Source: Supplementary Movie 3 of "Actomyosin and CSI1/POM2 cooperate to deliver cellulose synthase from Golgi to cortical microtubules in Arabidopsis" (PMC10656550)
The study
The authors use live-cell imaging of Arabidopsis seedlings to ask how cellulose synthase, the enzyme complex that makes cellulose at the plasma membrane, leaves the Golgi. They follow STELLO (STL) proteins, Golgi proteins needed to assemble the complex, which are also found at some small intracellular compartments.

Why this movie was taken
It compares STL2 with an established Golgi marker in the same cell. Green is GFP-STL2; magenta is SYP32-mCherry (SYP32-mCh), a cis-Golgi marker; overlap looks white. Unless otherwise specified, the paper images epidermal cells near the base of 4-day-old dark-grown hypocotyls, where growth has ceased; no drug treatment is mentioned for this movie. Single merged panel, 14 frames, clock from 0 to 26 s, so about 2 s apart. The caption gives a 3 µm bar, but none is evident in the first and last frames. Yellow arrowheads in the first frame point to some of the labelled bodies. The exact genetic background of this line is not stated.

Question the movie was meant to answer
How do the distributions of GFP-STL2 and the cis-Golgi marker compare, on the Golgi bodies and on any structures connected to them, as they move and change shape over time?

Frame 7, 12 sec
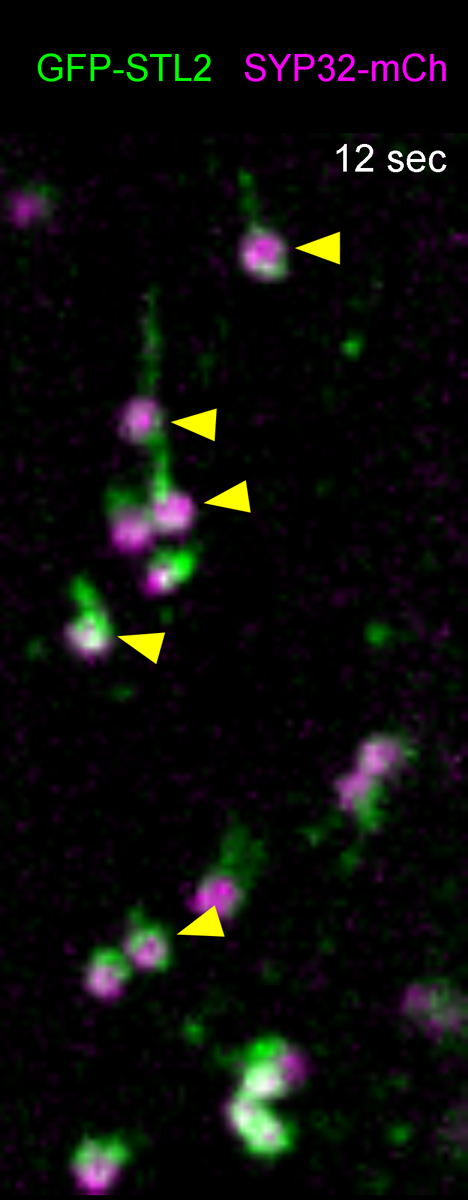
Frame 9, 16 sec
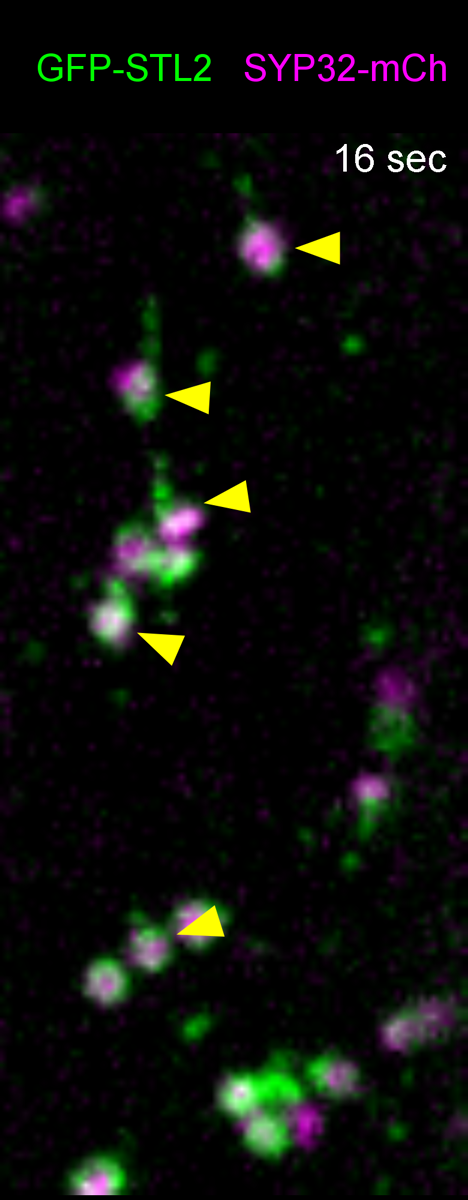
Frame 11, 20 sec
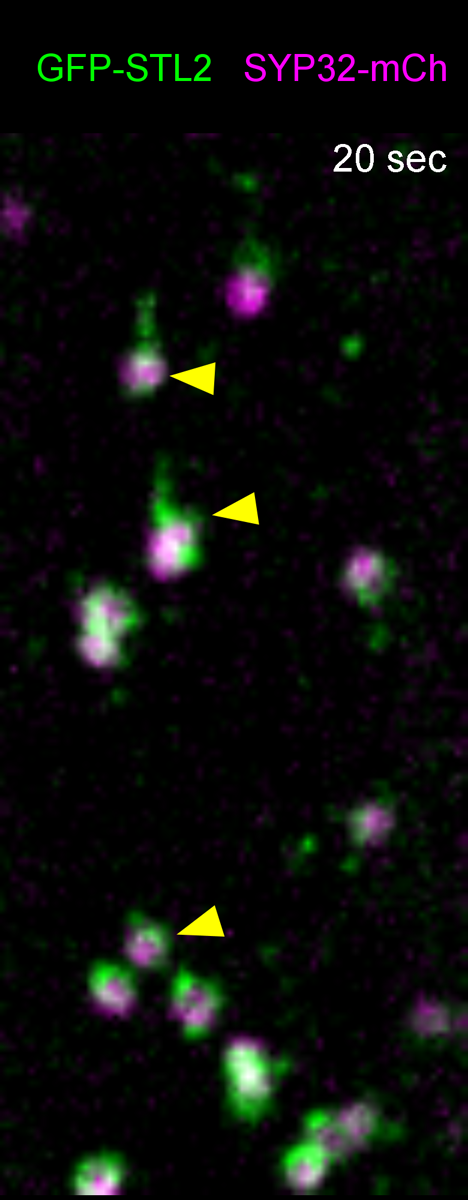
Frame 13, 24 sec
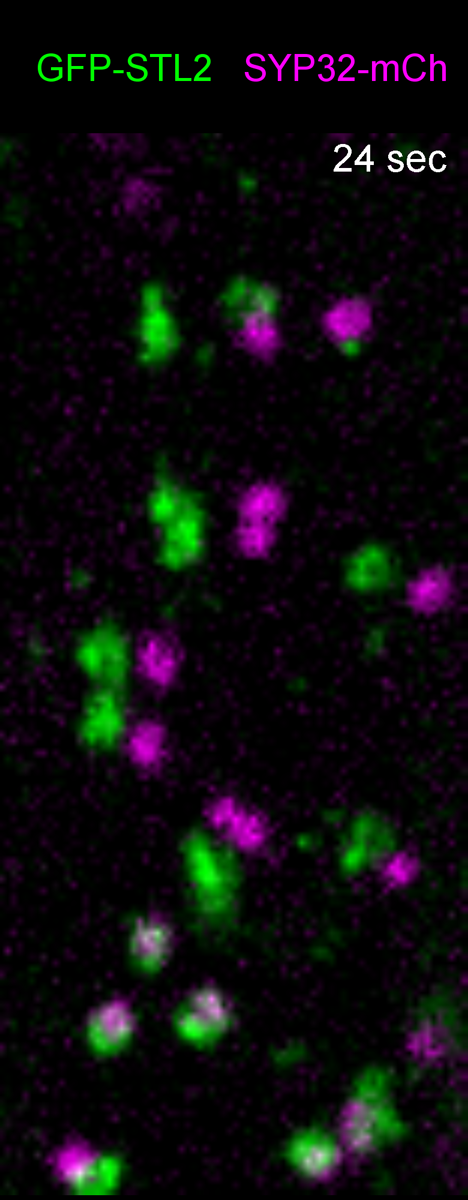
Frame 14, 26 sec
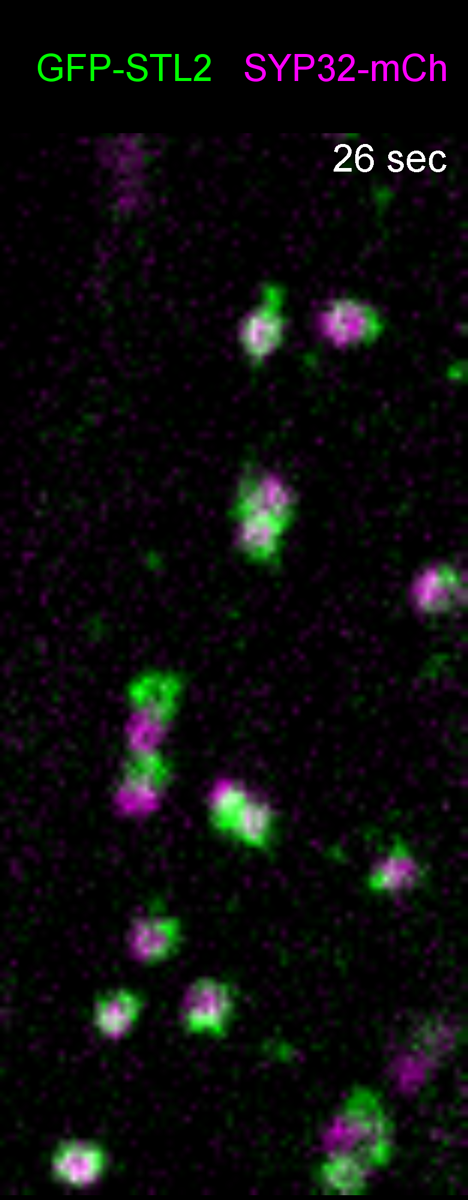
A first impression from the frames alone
A tail appears to break when its stack moves off, leaving the tip bead in place, although another tail survived greater stretch. Seen: the uppermost stack stays close to its tail tip for about 16 s, then moves away faster between 16 and 20 s. The link is faint at 18 s and undetectable by 20 s. The tip neither recoils nor clearly brightens, while the broad STL2 patch on the stack gathers back onto its body by 22 s. The upper-cluster thread looks longer at 12 s than this tail was at its last linked frame, yet it did not break. Inference: length alone does not set rupture; pulling rate, membrane supply or localised scission near the tip may matter. It could produce a stationary STL2 carrier while most tail membrane returns to the Golgi. The patch also fits channel lag, and the tether may only be too thin to see.

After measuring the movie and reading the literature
A Golgi tail snaps, leaving a still dot
In a plant cell one Golgi body pulled away from an anchored thread of its own membrane, which broke and left a still dot behind; the source paper already describes such breaks and measures how long the threads get.

What cannot be said comes first. One broken and one surviving tail cannot show that pulling rate decides rupture, and the other movies are mixed. Microtubule anchorage, cellulose synthase cargo and any scission machinery are untested, because none is labelled here.

In basal cells of a dark-grown hypocotyl, Golgi stacks draw out thin STL2-labelled tails. The first reader saw the uppermost stack leave its tail tip behind while a longer tail survived.

The break is real (1 of 1 tail examined). From 16 to 24 s the tip stays within about 0.07 um, although it had moved before 12 s. The stack leaves at roughly 0.15, then 0.27 um/s. The link is bright at 18 s (35.7), at the detection edge at 20 s (14.6) and gone at 22 s (2.2; empty-strip 95th percentile near 7). The reader's timing is about one frame early. The tip neither clearly brightens nor recoils.

The broad green patch on the stack is mostly an artefact: in 74 isolated Golgi measurements green trails magenta along the motion (r about -0.55 to -0.59), as sequential capture would give. It is not evidence of membrane flowing back.

The comparison thread did reach a greater length, about 2.2 um from tip to stack centre, against 1.6 um for the broken tail at its last clear link. Its stack then moved back toward the tip, so it was relieved of pull. This fits the authors' Golgi reversal class (Movie 9), though full absorption was not seen.

Rupture with a stationary dot appears in 4 of 5 other movies. It falls in the fastest measured interval in 2 of 3. In Movie 7 a faster step (0.58 against 0.35 um/s) did not break the tail, and Movie 4 survived a 0.34 um/s step. Five-second sampling cannot separate pull causing the break from the break freeing the stack.

The source paper reports the core: 42 of 71 events rupture, 19 retract, 10 reverse. Tail lengths overlap between outcomes, so 'length alone does not decide' is already in its plots. Myosin loss slows extension and lengthens tails that rupture. This individual break is not described; Supp Fig 3a shows a single time point.

The nearest other opened paper is on friction-driven scission, where faster pulling shortens time to break in BAR-coated tubes but bare tubes did not break. What is left as new is only a question: does extension speed predict outcome tail by tail? An ordinary event, already described.

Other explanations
1. Tether persists but is too thin to see (about 8%). For: the display is black-clipped. Against: the gap falls from 35.7 to 2.2 while separation rises only from 82 to 117 px, and the tip does not follow. No synthetic-tether test was run.

2. The dot is an independent STL2 dot beside the stack (about 4%). For: static STL2 dots exist, e.g. (351,346), and the tip was at a different place in frames 1-5. Against: a thread joins dot and stack in frames 7, 8 and 10.

3. Focus or channel artefact. Against it for the break: tip/static-dot ratio shows no fading at the break, and the static dot is in place to frame 13. For it on the patch: lag explains it.

4. Localised scission machinery near the tip: not testable here; 2 s sampling does not locate the cut.

5. Rate-dependent rupture. For: the broken tail extended at up to 0.26 um/s, the survivor at up to 0.16 (1 tail each); in Movies 2 and 4 the break fell in the fastest interval. Against: in Movie 7 a 0.58 um/s step drew the tail out without breaking it, faster than the 0.35 um/s interval in which it broke; in Movie 4 a 0.34 um/s step passed without a break. With 5 s frames, breakage freeing the stack is equally possible.

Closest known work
Nearest, opened: PMC10656550 (source). Same event, marker and stationary dot; tail lengths and extension velocities measured. Left as new: only extension speed against outcome, event by event, which is untested.

Opened: PMC5576516 (friction-driven scission). Pulled, BAR-scaffolded tubes break sooner when pulled faster; bare tubes pulled at 0.3-1.3 um/s did not break, so speed alone is not enough without a scaffold. Differs: in vitro and animal endocytic tubes.

Not opened, abstracts or openings only: PMC12778047 (friction-driven fission review), PMC5665954 (RAB6, myosin IIA and KIF20A at the animal Golgi), PMC4154393 (plant dynamin-related proteins).

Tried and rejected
Tests not run: (a) extension speed against outcome over many tails, needed for the rate claim, too few events; (b) the xi3KO movie (Movie 10), not opened because the five-movie limit was used; (c) synthetic-tether sensitivity; (d) microtubule, CSI1 or CesA labels, absent from this movie.

Against my reading: Movie 7's fastest step (0.58 um/s) did not break the tail; Movie 4 survived 0.34 um/s; the tip moved before frame 7; frame 11 still exceeds the empty-strip 99th percentile (14.6 against 11.4), so the break may be after 20 s; the link value is lower at frame 9 than at frame 10, so single-frame link values are noisy.

Rejected methods: whole-frame phase correlation. A check failed on a code error and was rerun as a check, with hand-placed seeds, so speeds are approximate; scale bars in Movies 4 and 7 were read off sheets, and absolute lengths there look too large against Fig 2b and are not used. If the scale is wrong the absolute speeds shift too; the ordering within each movie does not.

